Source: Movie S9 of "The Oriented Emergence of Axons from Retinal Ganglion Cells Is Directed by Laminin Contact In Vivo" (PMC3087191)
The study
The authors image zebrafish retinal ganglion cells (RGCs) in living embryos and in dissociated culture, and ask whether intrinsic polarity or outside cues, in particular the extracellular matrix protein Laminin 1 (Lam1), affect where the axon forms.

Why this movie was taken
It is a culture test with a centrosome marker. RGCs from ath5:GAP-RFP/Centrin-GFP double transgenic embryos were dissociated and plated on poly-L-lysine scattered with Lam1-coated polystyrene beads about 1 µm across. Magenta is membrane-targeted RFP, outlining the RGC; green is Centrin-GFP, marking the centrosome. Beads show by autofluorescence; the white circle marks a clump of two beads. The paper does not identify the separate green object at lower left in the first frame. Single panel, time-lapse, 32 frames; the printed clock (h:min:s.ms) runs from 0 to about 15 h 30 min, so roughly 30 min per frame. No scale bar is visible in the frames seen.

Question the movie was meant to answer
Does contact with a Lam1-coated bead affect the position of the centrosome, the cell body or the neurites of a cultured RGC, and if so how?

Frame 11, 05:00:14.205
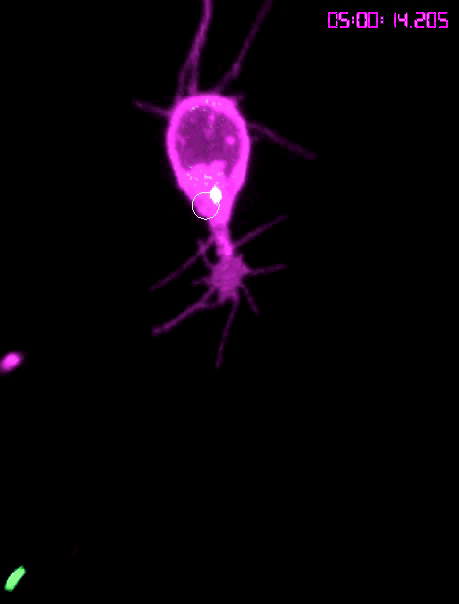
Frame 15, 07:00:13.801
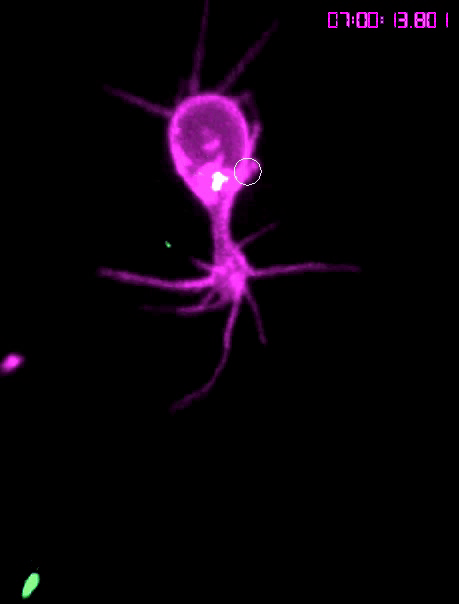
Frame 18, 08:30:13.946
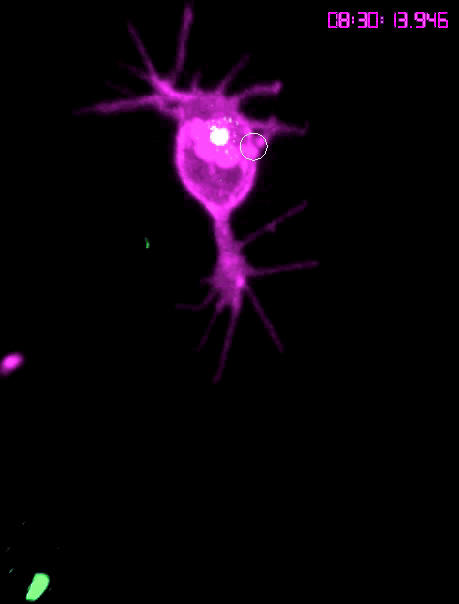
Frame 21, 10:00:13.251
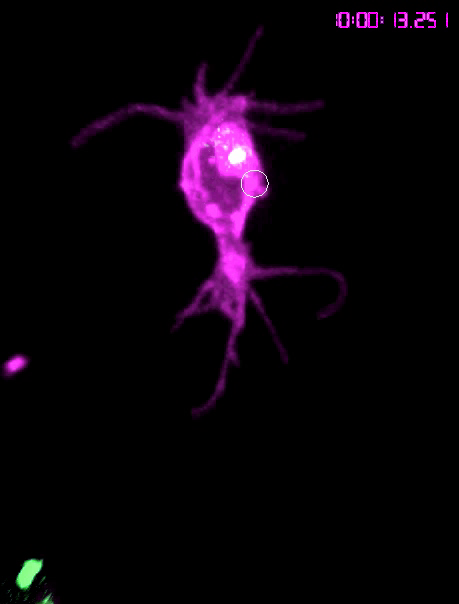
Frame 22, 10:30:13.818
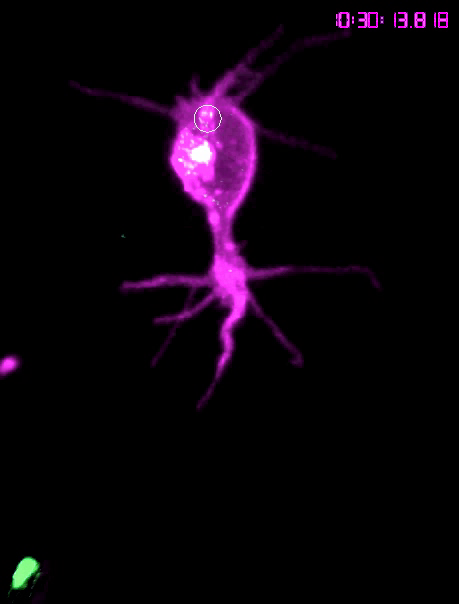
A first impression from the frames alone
The same beads sit on the soma flank for about 4.5 h without inducing a second neurite. Seen: first contact is followed within 30 min by a growth-cone-like sheet, but from 05:30 to 10:00 the beads lie on the flank and no lasting neurite or sheet forms around them. Filopodia pass nearby at 08:30-09:00, yet major protrusion stays at the two poles. Inference: the response may depend on an early time window, on contact by a process tip, or on the bead being fixed to the substrate so that it can resist pulling. An established neurite might also suppress new ones, or the beads may have lost Laminin.

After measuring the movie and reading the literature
Loose laminin beads start no second axon
In one cell, a pair of laminin-coated beads whose first touch was followed by an axon was pulled loose and rode on the side of the cell body for 4.5 hours without a second lasting process forming, an outcome the source paper's figure shows and its text largely explains.

The tests that would settle the cause cannot be run from these files: BSA beads on a cell body, fresh or fixed laminin beads on the flank of a polarised cell, and a check of laminin on used beads. What follows concerns one cell and one bead pair.

A retinal ganglion cell in culture touched the beads with one thin process. Within one 30 min interval that process carried a growth-cone-like sheet. The cell body moved toward the beads, the beads came loose, and in frames 12-21 (05:30-10:00) they rode on the right edge of the cell body.

No lasting process formed at the beads in any of these ten frames. Signal just outside the cell body at the bead bearing averaged 0.5-20.9 grey levels, against 50-102 at the base of the existing neurite, the positive control. Two details need correcting. The beads move along the flank and later over the cell body. And in one of the ten frames, frame 18, a triangular protrusion lies against them, covering an area fraction similar to that around the beads in the growth cone, and gone one frame later. In a fixed right-flank window frame 18 is the highest of 27 frames, though bead light may contribute. Filopodia in that sector also appear without the beads, so this may be coincidence.

The best account is early commitment of the first neurite together with loss of anchorage; the movie cannot separate them. Lost laminin, an insensitive flank and chance remain open. Whether the beads were still active is uncertain: the paper says the centrosome tracked them, but I find only a weak vertical relation and no horizontal one, and one of 19 time shifts does as well. Centrosomes also move in cultured cells without beads.

The paper already covers most of this. Its text says that the original neurite stayed committed when the bead was pulled onto the cell body, and that commitment is an early event needing laminin only transiently. The caption describes the dislodging, and Figure 5D shows the flank beads with no second neurite. Only the explicit negative sentence was not found.

Neither of two other movies opened contains a loose bead on a cell body. In mmc14 one saturated cell is drawn to a point at a fixed clump, a hint that anchorage matters and no more. Literature searches gave no closer case. This is a single-cell negative that follows the paper's own conclusion.

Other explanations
1. Lost, masked or internalised laminin: about 15%, untested. The paper's centrosome tracking speaks against it, but my own check is weak: over 20 frames the vertical positions correlate (Spearman 0.51, nominal p 0.02, frames not independent), the horizontal ones do not (-0.05), and mean bead-centrosome distance 31.0 px is matched or beaten by 1 of 19 time shifts, whose mean is 36.2.
2. Only process tips respond, the flank is insensitive: about 13%. For: first response was at a tip. Against: the frame 18 protrusion.
3. Chance in one cell, flank processes being sparse anyway: about 12%. For: the mirror flank is nearly empty too.
4. Projection, with beads above the cell in some frames: beads appear over the soma at frame 23. It overlaps loss of anchorage and is not given a separate share.

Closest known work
PMC3087191 (source, opened) is the nearest: same cell, movie, dislodging and conclusion of early transient commitment. What is left as new is only the explicit count of no second lasting process, and the one-frame sheet at frame 18. It also describes cAMP/cGMP reciprocal regulation, a known way for one axon to keep other neurites from becoming axons.
PMC9635826 (opened in passages): matrix stiffness directs axon formation in hippocampal neurons; no laminin bead on a soma in the passages read.
PMC1636330 (not opened, abstract only): RGC polarization in zebrafish in vivo.
PMC13538037 (not opened, abstract only): soma-initiated oscillator primes axon choice.
Searches gave no closer match.

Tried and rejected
Protrusion length per angle: rejected because the soma mask swallowed the neurite in frames 13 and 21; replaced by a larger opening and fixed ring. Full-ring signal around the beads: includes the soma, so only the right-of-bead part was used for frames 12-21. Bead-bearing values outside frames 12-21 in a check include the neurite and were not used. A persistent bead-linked filopodium: rejected, since filopodia at 75-90 deg exist without beads there. Centrosome tracking as independent proof of live laminin: not established by my measurement. mmc14 as a control: no clean case.

